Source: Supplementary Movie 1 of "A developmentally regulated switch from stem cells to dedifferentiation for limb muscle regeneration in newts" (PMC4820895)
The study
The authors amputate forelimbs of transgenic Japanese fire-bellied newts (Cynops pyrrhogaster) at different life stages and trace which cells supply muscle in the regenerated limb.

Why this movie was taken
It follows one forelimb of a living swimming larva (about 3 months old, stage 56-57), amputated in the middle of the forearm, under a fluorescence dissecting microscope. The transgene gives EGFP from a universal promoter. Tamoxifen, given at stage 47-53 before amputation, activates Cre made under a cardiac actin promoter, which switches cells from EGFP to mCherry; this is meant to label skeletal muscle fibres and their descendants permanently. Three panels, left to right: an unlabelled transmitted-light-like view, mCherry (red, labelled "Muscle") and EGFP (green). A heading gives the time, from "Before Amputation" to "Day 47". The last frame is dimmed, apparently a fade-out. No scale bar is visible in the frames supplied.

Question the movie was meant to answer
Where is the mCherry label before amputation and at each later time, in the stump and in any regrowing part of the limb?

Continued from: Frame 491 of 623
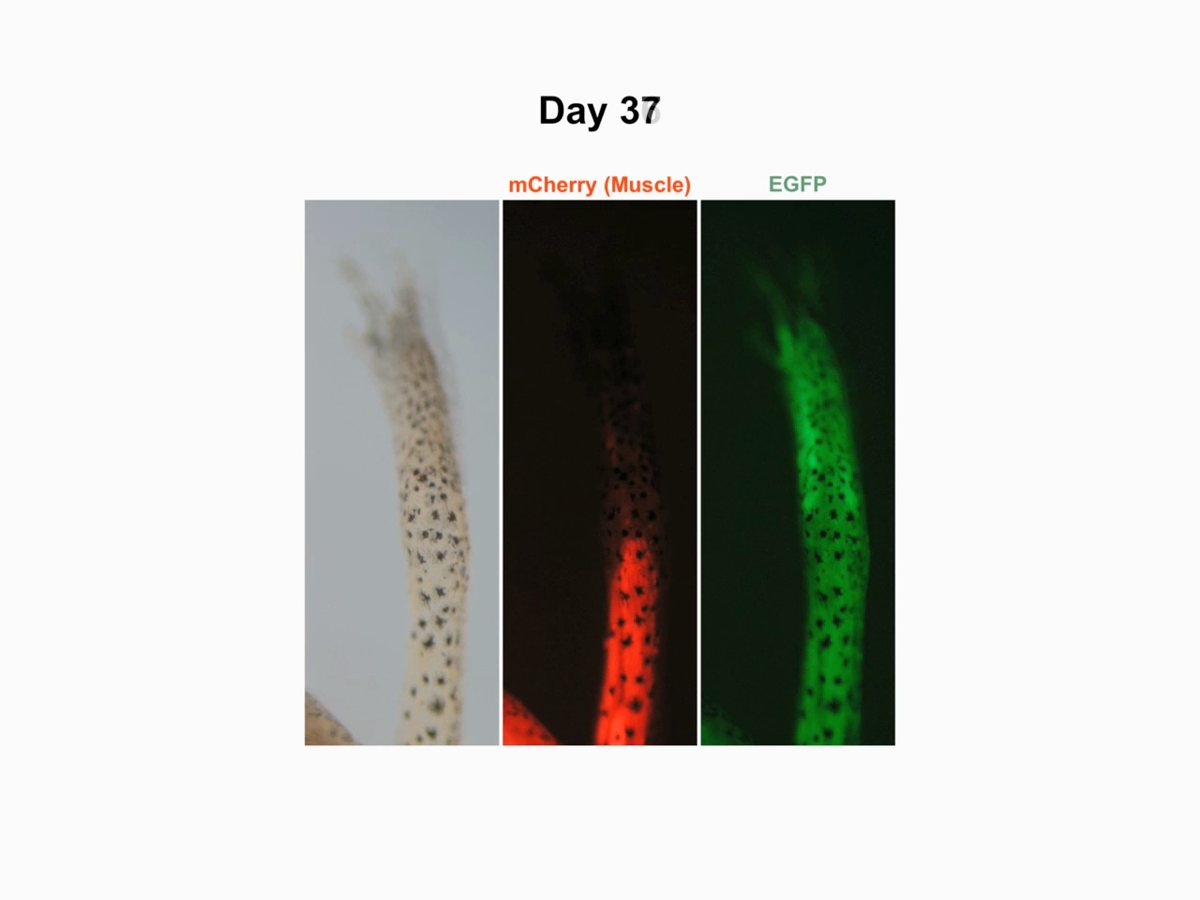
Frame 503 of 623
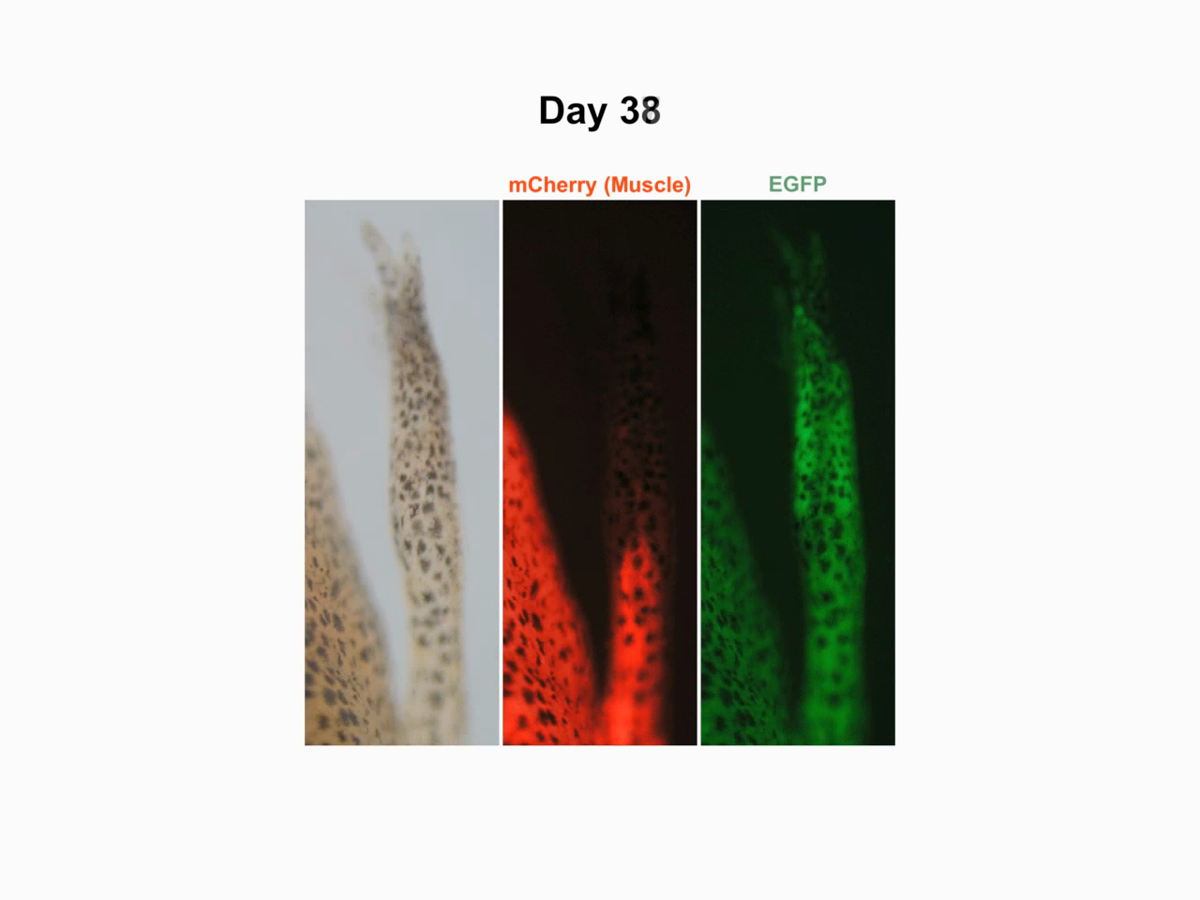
The regenerate keeps its new form on day 38, and strong mCherry still ends where it did. The distance from there to the longest digit increases by a little over a tenth, but the limb has shifted, bringing the trunk flank alongside it, and the digits are better focused, so growth over this single day is uncertain.

The small mCherry patch in the new forearm stays in place and still stands well above its surroundings, although the melanophores have spread their pigment somewhat. EGFP is no brighter at the patch than around it, which argues further against leakage and leaves a few labelled cells or an autofluorescent spot. A weak haze also covers the near half of the new forearm. The strongly labelled flank, probably body-wall muscle, shines between similar spots, showing that pigment alone does not hide abundant label.

EGFP is brighter in the new forearm than in the stump, and the step lies about half a forearm width beyond the mCherry front, where large stump spots give way to small crowded ones, close to the original cut. That fits regenerated tissue built from unconverted cells, perhaps including new muscle; denser tissue, skin or sharper focus could also contribute.

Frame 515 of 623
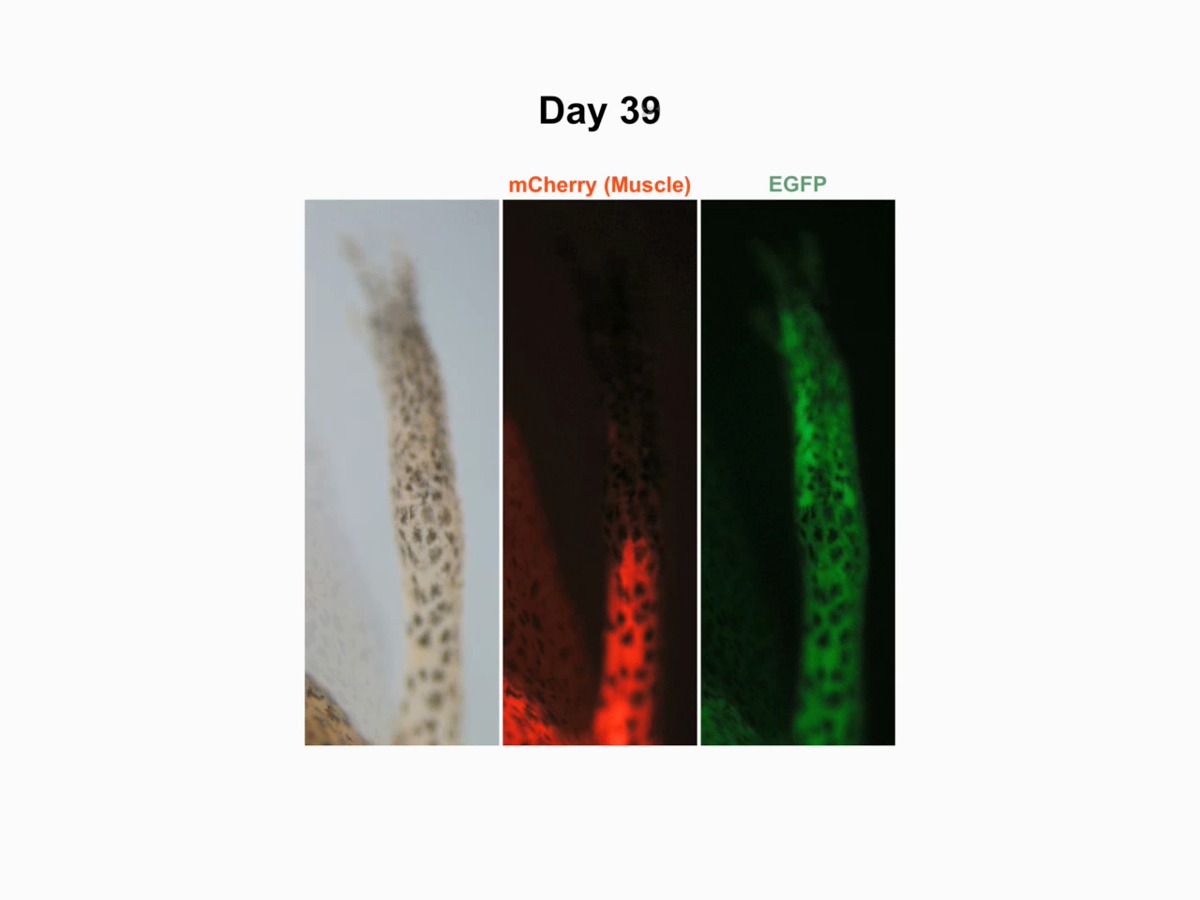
The regenerate is holding its form on day 39, with no measurable outgrowth. The distance from the labelled muscle to the longest digit has not increased, so part of day 38's apparent gain was probably posture or focus. The three digits look more splayed, and the shortest stands out more clearly. Deepening of the clefts between them could do this, but so could a relaxed or turned hand. Differentiation of skeleton and muscle may continue inside without changing the outline.

The strong mCherry front has not moved. The small patch along one edge of the new forearm is present again, at the same place and clearly brighter than its surroundings, so it is a lasting feature rather than a one-day effect. The hand is even darker than the surrounding background, so it adds no detectable label, although its dense pigment may absorb some light. EGFP still fills the new forearm and again drops at the boundary between small crowded and large stump melanophores, which supports yesterday's contrast. The flank's dimming belongs to the fading day 38 image, not to label loss.

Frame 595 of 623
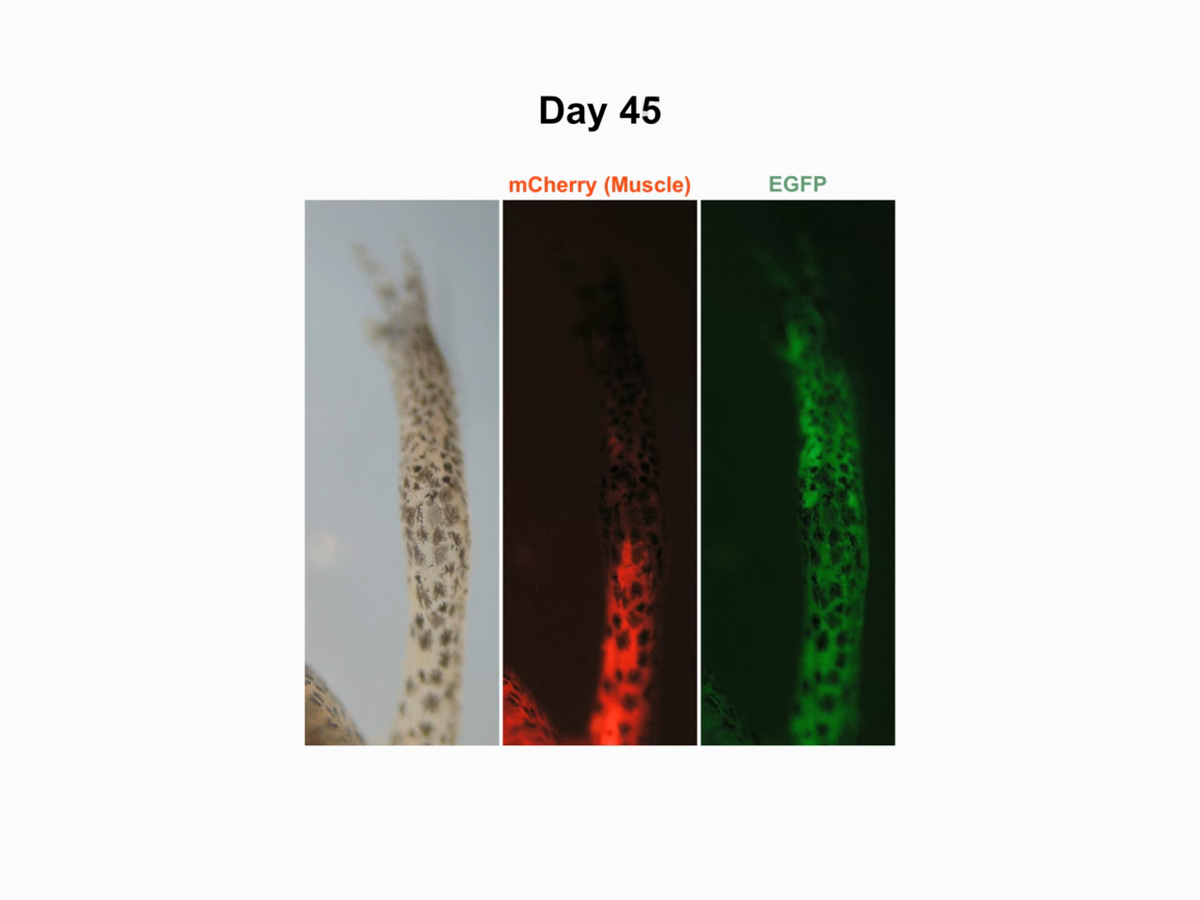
The regenerate has largely finished lengthening and is maturing in form: the distance from the labelled muscle to the longest digit is about the same on day 45 as on day 39. Three slender digits persist and now carry distinct melanophore spots, although sharper focus helps reveal them. Melanophores are smaller and more crowded across the new forearm than in the stump, as expected for recently repopulated skin. Internal differentiation of skeleton and muscle probably continues unseen.

The strong mCherry front keeps its place through changes in posture and pigment. The small patch along one side of the new forearm is visible every day and brightens from under a fifth of stump level on day 40 to roughly two-fifths on day 45. Its fixed place suggests a few labelled cells or a short labelled fibre, although autofluorescence cannot be ruled out. Leakage is a poor explanation: the patch overlaps bright EGFP, but similarly bright EGFP elsewhere has much less mCherry, with only a faint speck at the bright EGFP spot near the hand.

EGFP is brighter in the new forearm than in the stump on most days. This fits regrowth mainly from unconverted cells, though it does not identify muscle.

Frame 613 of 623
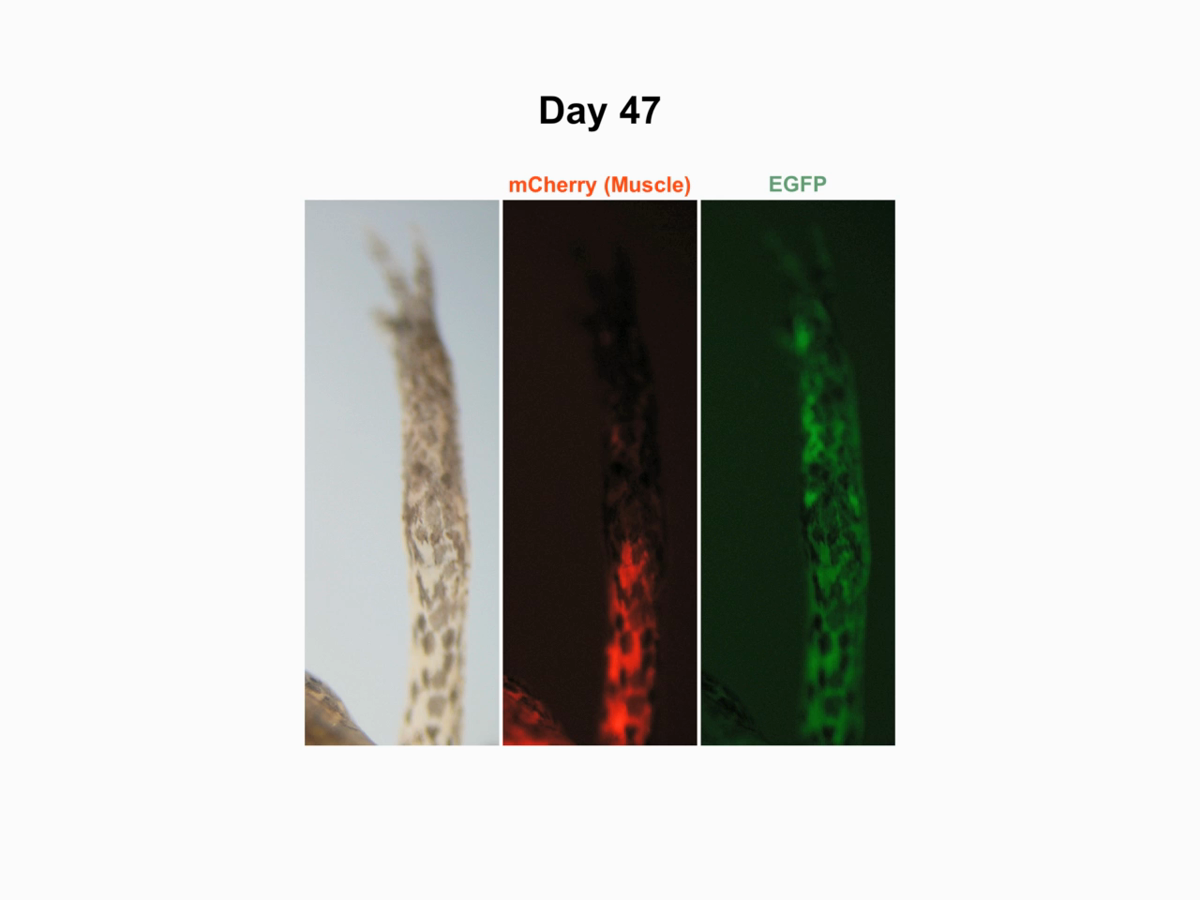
The regenerate ends the record as a small forearm and hand with three clear digits; a newt hand normally has four (PMC4918474), so the last is hidden or not yet formed. Its length shows no reliable change: the digits look shorter on day 46 and longer on day 47, as expected from hand posture. By day 47 the melanophores have spread their pigment into broader, partly merging patches, which probably adds to the dimming of EGFP in the new forearm.

The strong mCherry front still ends in old stump skin, just short of the original cut. The small patch beyond it keeps its place at about two-fifths of stump brightness, so a few labelled cells are a real possibility. A faint mCherry speck also coincides with the bright EGFP spot near the hand, but its mCherry is much weaker for its EGFP than the patch's, so leakage could explain the speck without explaining the patch.

Across 47 days, labelled fibres made at most this small contribution. Most new muscle therefore probably came from unlabelled progenitors such as satellite cells, the reported source in axolotls (PMC5743758). In a later study of this newt, no fibre-derived mononucleate cells were found in larval regenerates (PMC9343386). Confirming the source here would require muscle and satellite-cell markers in sections.

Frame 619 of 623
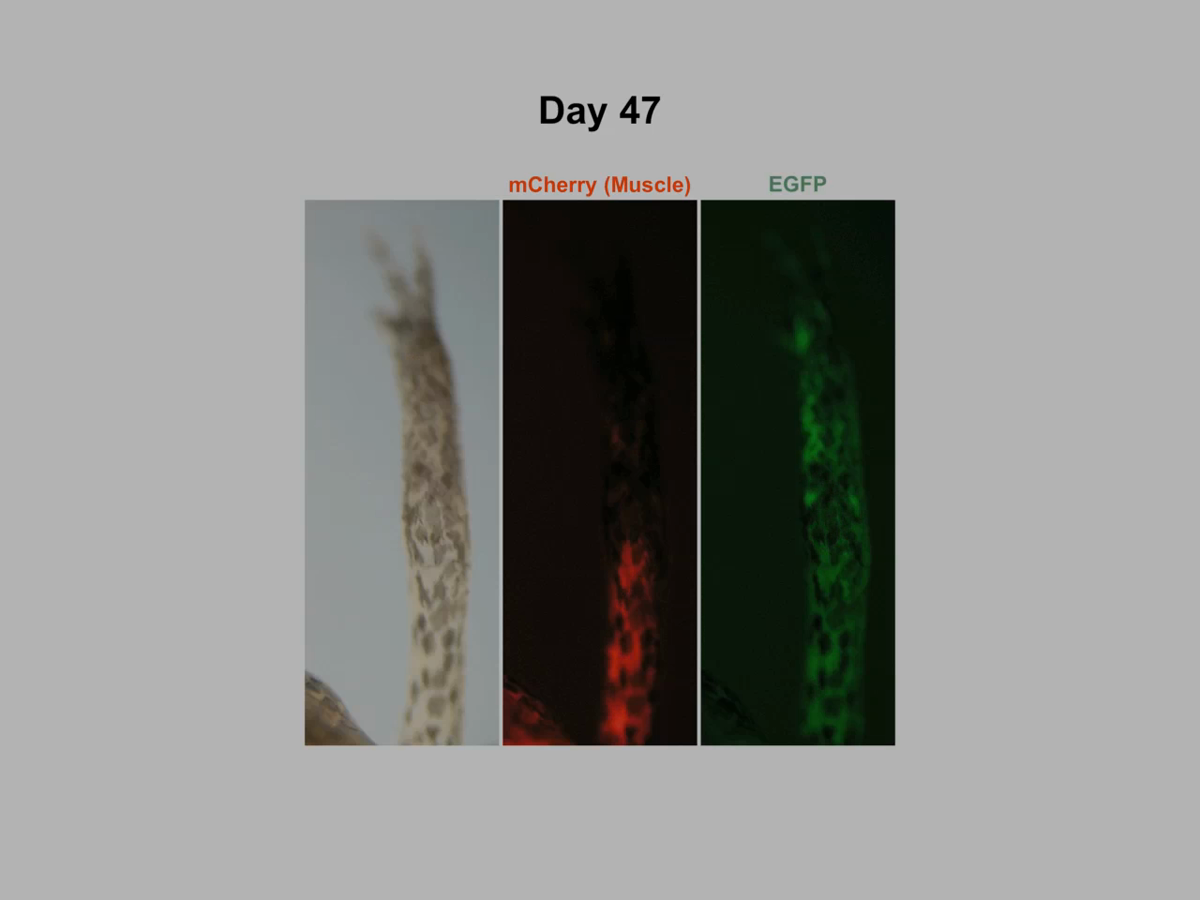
The regenerate and its labelled stump muscle do not change here: this is the same day 47 image fading out, so the equal dimming of mCherry, EGFP and the limb itself is not label loss. The melanophores, the digits, the mCherry front and the small patch beyond it all keep their places and add no new evidence.

The larva therefore ends with a new forearm and hand in which labelled fibres make no substantial detectable contribution, the one small patch aside. Silencing of the transgene in fibre descendants could also hide them, but EGFP in the regenerate shows that the universal promoter works in at least its unconverted cells. That leaves unlabelled progenitors, probably satellite cells, as the likelier source of most new muscle. This result covers one larva, and older newts use another source: in this species fibre-derived cells appear in the blastema only once animals have grown well past metamorphosis (PMC9343386).

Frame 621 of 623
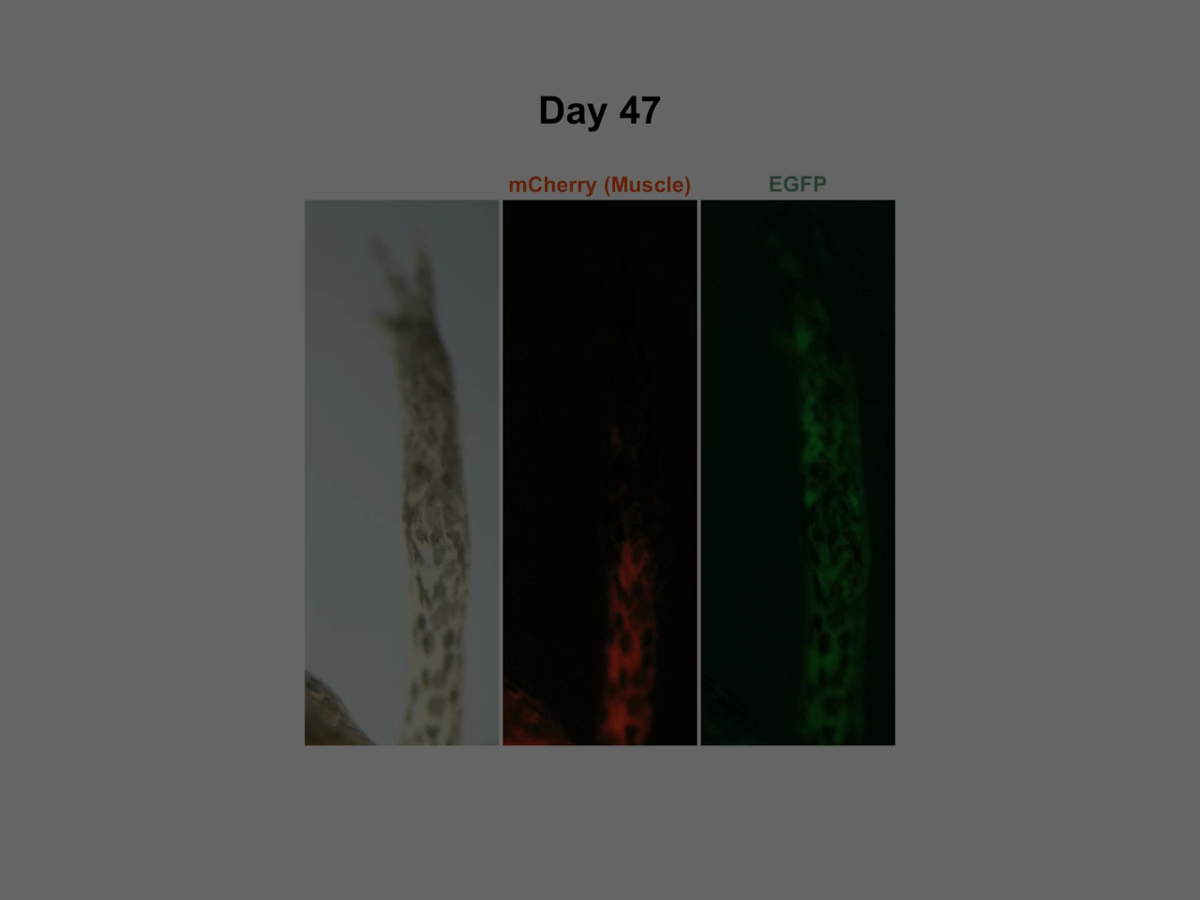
The regenerate and the labelled stump muscle show no biological change: this is still the day 47 image, fading further. mCherry and EGFP dim together with the whole limb, while the digits, the melanophores and the mCherry front keep their places. The small patch beyond the front is still just visible, and the speck near the hand sinks into darkness with the fade, so neither tells us more about labelled cells.

The strength of the dark regenerate as evidence depends on how many fibre nuclei had switched. A multinucleate fibre can glow throughout when only some of its nuclei have switched, so mononucleate cells released from it could carry unswitched nuclei and lack mCherry. In a related line of this newt, 17-42% of fibre nuclei were labelled (PMC9343386). At that rate a large fibre contribution would still have left many marked cells in the forearm and palm, whereas a small one could pass unseen or show only as a patch like this one.

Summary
A larval newt forelimb rebuilds itself by closing the wound, gathering progenitors into a blastema, then growing and patterning them. Before amputation, mCherry-labelled muscle ran through the forearm into the palm. The cut on day 0 exposed labelled tissue. By day 1 the end had a smooth cover, probably with wound epidermis at its rim, and the label had already withdrawn about one forearm width behind the tip, probably because severed fibres recoiled or degenerated. A ragged fringe of label faded through day 8, when the end was a round bulb. A dome rose from it around days 9 to 10 and became a cone by day 14, probably through progenitor division. Growth slowed around days 16 to 18, then resumed, and the tip curved. A digit bud showed on its inner edge from about day 27, two points formed at the tip by day 29 and two clear digits by day 30, and the bud became a probable third digit by days 32 to 33; a fourth was never seen. Length changed little from about day 39 to day 47, while maturation inside probably continued. mCherry stayed strong in the stump, and its front did not advance. One small mCherry patch appeared in the new forearm from about days 33 to 36 and lasted to day 47.

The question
Before amputation, mCherry extended through the forearm into the palm and was faint or absent in the digits (frame 1). Afterwards it stayed strong in the stump but ended below the tip (frame 73, day 2) and then in old stump skin just short of the regenerate (frame 341, day 24; frame 503, day 38; frames 613 to 621, day 47). The movie answers clearly for abundant label: none is detectable beyond that front. It answers only partly for rare cells, because the small lasting patch in the new forearm could be a few labelled cells or autofluorescence; leakage from EGFP fits it poorly. New muscle and its source are not shown. Unlabelled satellite cells are an inference, consistent with a later study that found no fibre-derived mononucleate cells in larval regenerates of this species (PMC9343386).

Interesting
1. The mCherry front stays put from about day 1 to day 47, roughly half a forearm width short of the original cut. Cut fibres may recoil or degenerate and then not extend again, and new muscle may form separate fibres. I am fairly sure of the boundary, but not of this cause. Serial sections stained for myosin, mCherry and laminin would show whether fibres cross it.

2. From day 31, EGFP is usually brighter in the new forearm than in the stump. The step does not lie at the muscle front but beyond it, where large stump melanophores give way to small crowded ones, close to the cut. Both changes probably mark where regenerated tissue begins. I am fairly sure of the pattern and unsure why EGFP is brighter: unconverted muscle, skin and tissue density could each do it. Myosin staining in sections, EGFP-only control animals and marked stump melanophores would separate these.

3. The small mCherry patch stays at one place and rises from about a tenth of stump brightness on day 34 to about two-fifths on days 45 to 47, while equally bright EGFP nearby has little mCherry. I am fairly sure it is real signal and unsure whether it is mCherry. It could be a few fibre-derived cells, a short labelled fibre, or autofluorescent pigment. Antibody staining for mCherry and myosin, with untreated siblings imaged alongside, would decide.

